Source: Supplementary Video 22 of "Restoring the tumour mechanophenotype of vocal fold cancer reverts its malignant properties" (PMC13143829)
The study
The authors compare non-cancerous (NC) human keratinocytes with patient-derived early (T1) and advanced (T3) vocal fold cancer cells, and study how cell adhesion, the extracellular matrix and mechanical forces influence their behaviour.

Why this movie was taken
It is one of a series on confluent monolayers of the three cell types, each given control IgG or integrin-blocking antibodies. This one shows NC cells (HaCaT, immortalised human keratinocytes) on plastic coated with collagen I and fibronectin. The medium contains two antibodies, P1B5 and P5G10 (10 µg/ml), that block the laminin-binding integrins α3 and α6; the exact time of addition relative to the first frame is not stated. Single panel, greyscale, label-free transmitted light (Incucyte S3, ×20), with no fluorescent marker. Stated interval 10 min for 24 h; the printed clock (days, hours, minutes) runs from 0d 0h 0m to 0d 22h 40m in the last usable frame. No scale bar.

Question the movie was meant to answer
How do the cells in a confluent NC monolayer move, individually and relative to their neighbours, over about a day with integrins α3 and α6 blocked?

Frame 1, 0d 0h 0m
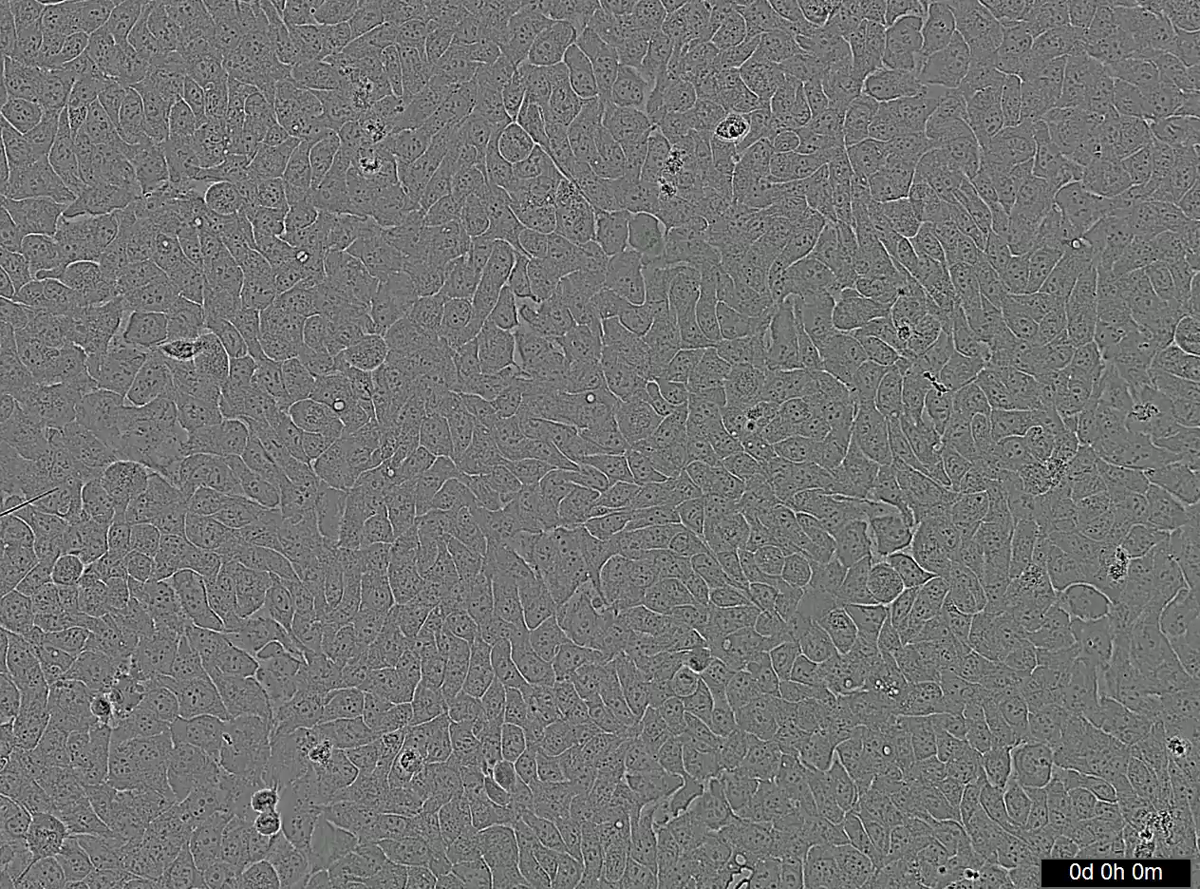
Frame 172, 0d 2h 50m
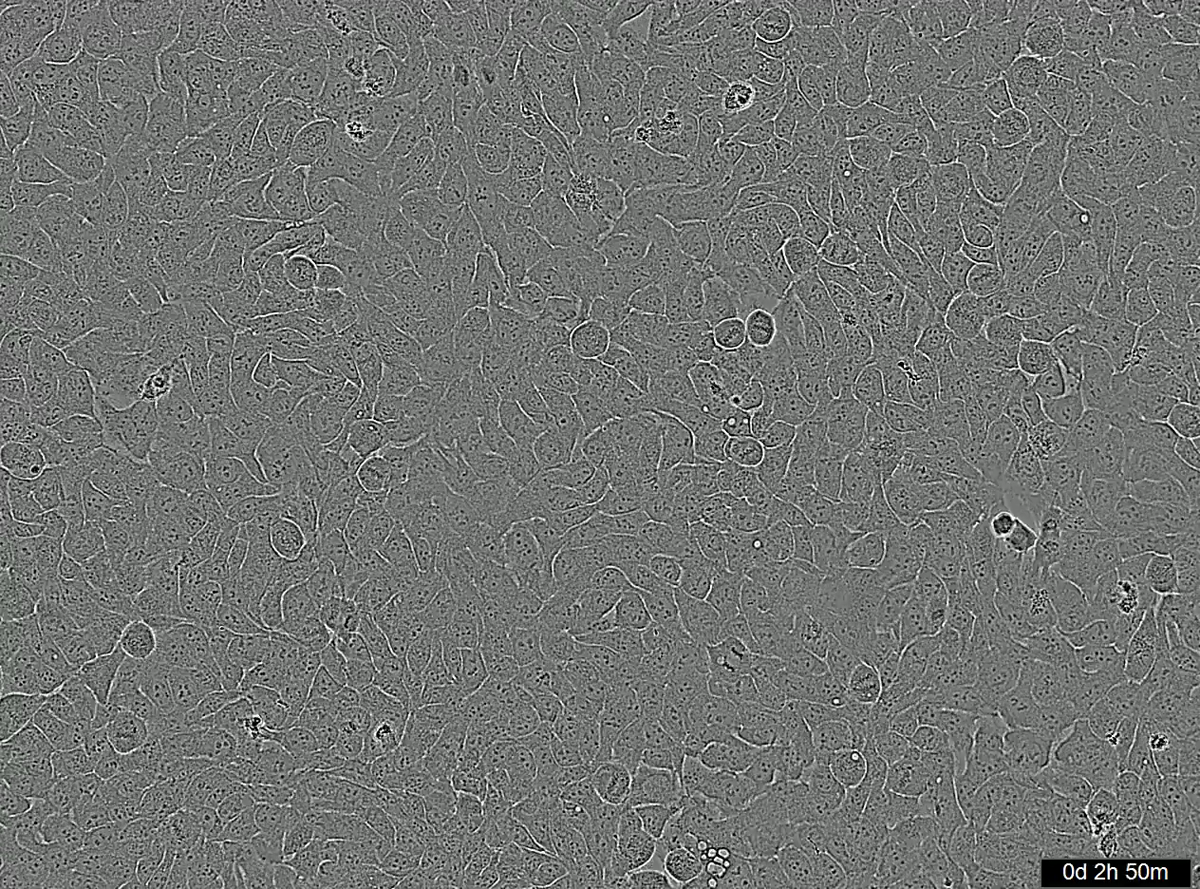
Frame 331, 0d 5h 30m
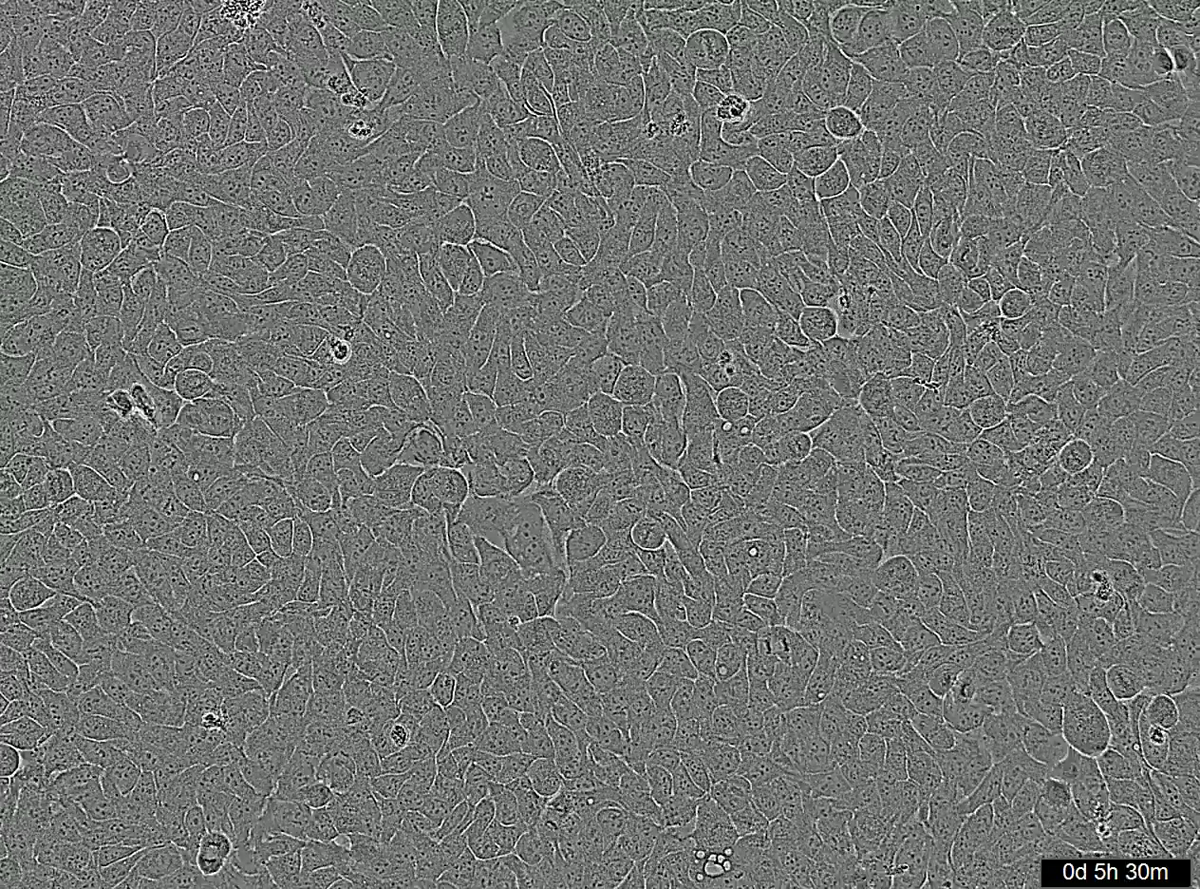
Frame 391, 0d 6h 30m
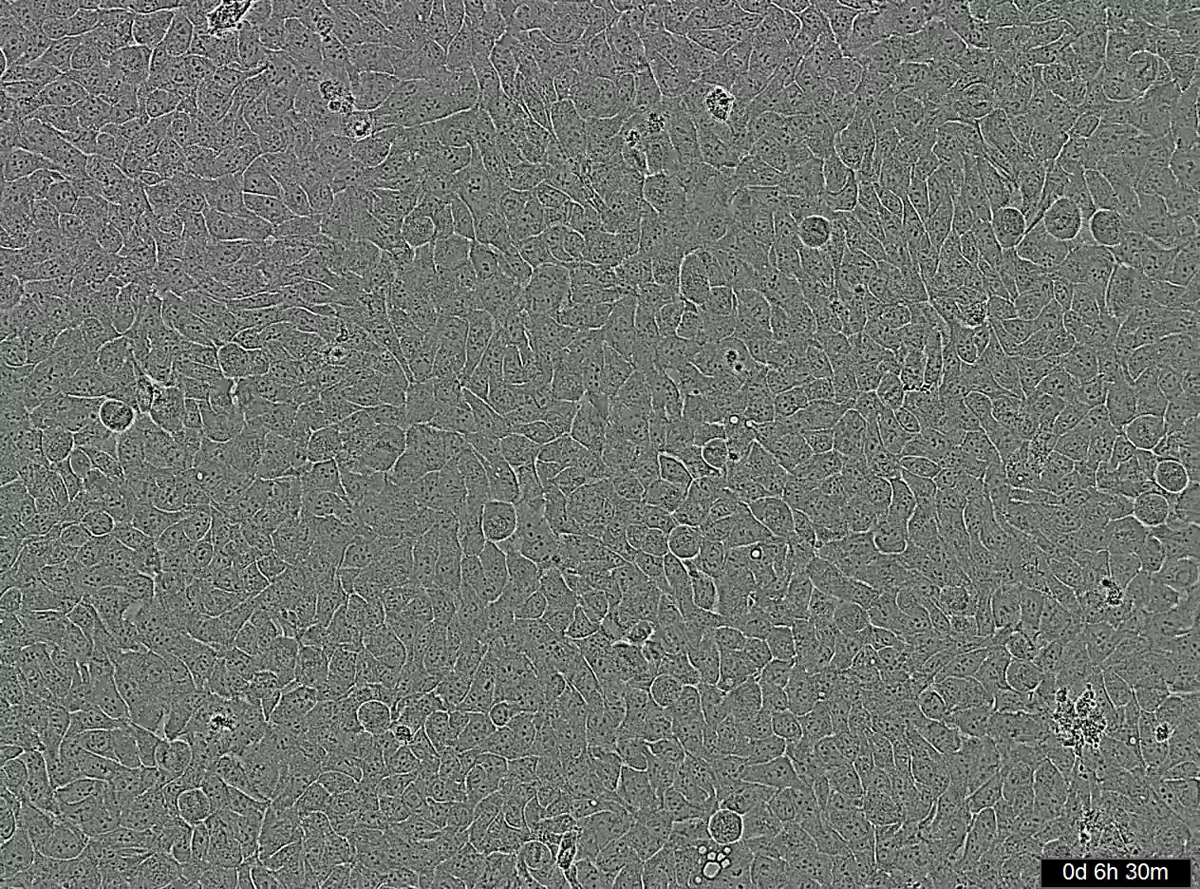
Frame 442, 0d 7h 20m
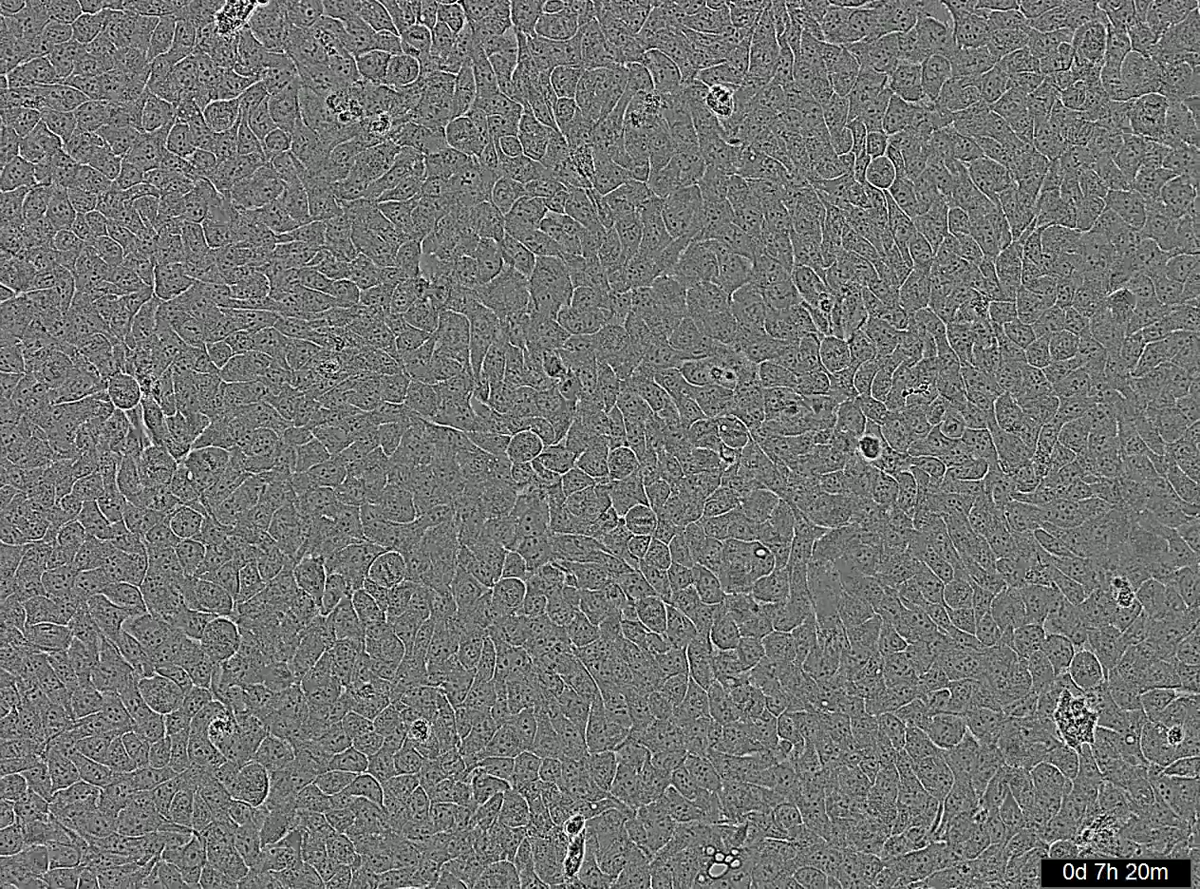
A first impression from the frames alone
A closed, dividing keratinocyte sheet fails to stream when α3 and α6 are both blocked. Seen: the sheet stays confluent and mitotic to 22h 40m, while long-lived clumps keep almost the same positions. The notes put its net travel below one cell diameter, against about seven for the matched IgG sheet, with α3 block alone resembling the double block. Established: integrins bound to laminin-332 can supply traction and polarity, while collagen and fibronectin receptors are separate. Inference: staying attached and cohesive appears separable from moving collectively. The laminin grip may therefore set shared direction or net traction rather than attachment. Starting density and field choice remain rival explanations.

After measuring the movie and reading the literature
Blocking laminin receptors stops keratinocyte sheet streaming
In single films, a closed sheet of human skin cells given antibodies against two laminin receptors stays attached and keeps dividing but travels only about one cell width in a day, while the control-antibody sheet flows about eight; the source paper already plots this, and these films cannot show whether the loss is of direction, grip or general motility.

First, what could not be tested: each condition has one field, nuclei could not be counted reliably, the antibody addition time is not stated, and traction and laminin-332 were not imaged. Everything causal below is inference.

A confluent keratinocyte sheet can jostle locally and flow as a body. In the one NC movie with integrins α3 and α6 blocked, the flow nearly vanishes and the jostling is reduced, yet the sheet stays closed. Virtual tracers that remain in the field end a median 30 µm from their start, about one cell, against 240 µm in the one IgG movie. The first reader's 'below one cell diameter' relied on positions not corrected for a whole-field step near 12 h; correction raises 24-25 to 30 µm. Rounded and metaphase cells are seen to the end, uncounted, and clumps keep their places.

All four NC blocked movies travel much less than the IgG one. α3 and β1 resemble the double block; α6 keeps near-control local speed early and a weak, uneven flow. The one T1 double-blocked movie still flocks, so the effect is not a general rule for double block.

Several measurements cut against a strong reading. The difference is present in the first half hour (14.4 against 23.3 µm/h). The IgG sheet slows to nearly the same speed by 20-22 h. Local motion falls as well, 12.3 against 19.1 µm/h over the first two hours, so loss of shared direction is not isolated from loss of motility. My correlation lengths do not separate the arms. Thus separability of attachment from flow is seen; the claim that laminin grip sets direction or net traction is untested.

The paper already reports this. It states that α3, α6 and β1 block reduced NC collective motion and hastened jamming, citing this movie, and plots speed, correlation length and alignment in Fig. 3d,e and Extended Data Fig. 4d. The order of conditions agrees with mine; absolute speeds differ about two-fold or more for reasons I could not resolve. A small caution: bumps in its Fig. 3d near 13 h, and in β1 near 21 h, plausibly reflect whole-field steps; the β1 one is an out-and-back jump within two intervals.

Elsewhere, wound-free HaCaT streaming, its EGF and connexin control, α3β1-dependent coordinated sheet migration (cited) and α3/α6 cooperation in zebrafish are described. Nothing in the main claim is left as new, and I score it low.

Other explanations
1) Well or field difference in spontaneous flow (about 25%). For: single fields; IgG faster from 0-0.5 h. Against: 4 of 4 blocked NC movies travel less, a6 graded, local speed differs too.
2) Density or stage of the blocked sheet (about 10%). Cells look alike at t0, but no count was possible and the texture length is insensitive, so it is not excluded.
3) General toxicity or steric effect of bound antibody (about 5%). Against: dividing cells to the last frame, local speed near control in a6.
4) Stage drift making the IgG stream (<3%). Against: ten hours of smooth flow only in that NC movie; true steps look different and shared: two intervals at 11.8-12 h totalling about (+5 to +7, +6 to +7) um in a3a6, IgG and a3, less distinct in a6 and b1.
5) PIV failure on still sheets (<2%). Against: correlation is higher there; flow is detected in IgG and T1.

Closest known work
Nearest: PMC13143829 (source, opened): same finding, same movies; nothing in the main claim is left as new. 
PMC6131553 (opened at passages): wound-free HaCaT streaming after serum re-stimulation; integrins a6/b4 as polarity markers; no a3/a6 blocking in the passages read. 
PMC12866692 (opened at passages): HaCaT and VFC flocking after EGF, connexin-dependent; no laminin-integrin block in the passages read. 
PMC13604175 (opened at passages): cites a3b1-null mouse keratinocytes failing to migrate as a coordinated sheet; scratch wound and gene loss instead of antibody in a closed sheet; the cited primary paper was not found or read. 
PMC13286361 (opened at passages): a3 and a6 partly redundant in zebrafish lateral line collective migration; in these HaCaT movies the a3 antibody alone looks sufficient (1 movie). 
PMC8784505 and PMC3341393: abstract openings only.

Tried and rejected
Stage drift as source of the IgG flow: rejected, though real shared steps exist. PIV failure: rejected with unrelated-frame null. Correlation length as discriminator: 85-126 um in a3a6, 91-127 in IgG, no clear separation, so reduced correlation was not reproduced by my measure. Texture length for density: insensitive; nuclear count by eye: unreliable. Added effect of a6 on a3 block: not seen, a3 alone is equal.

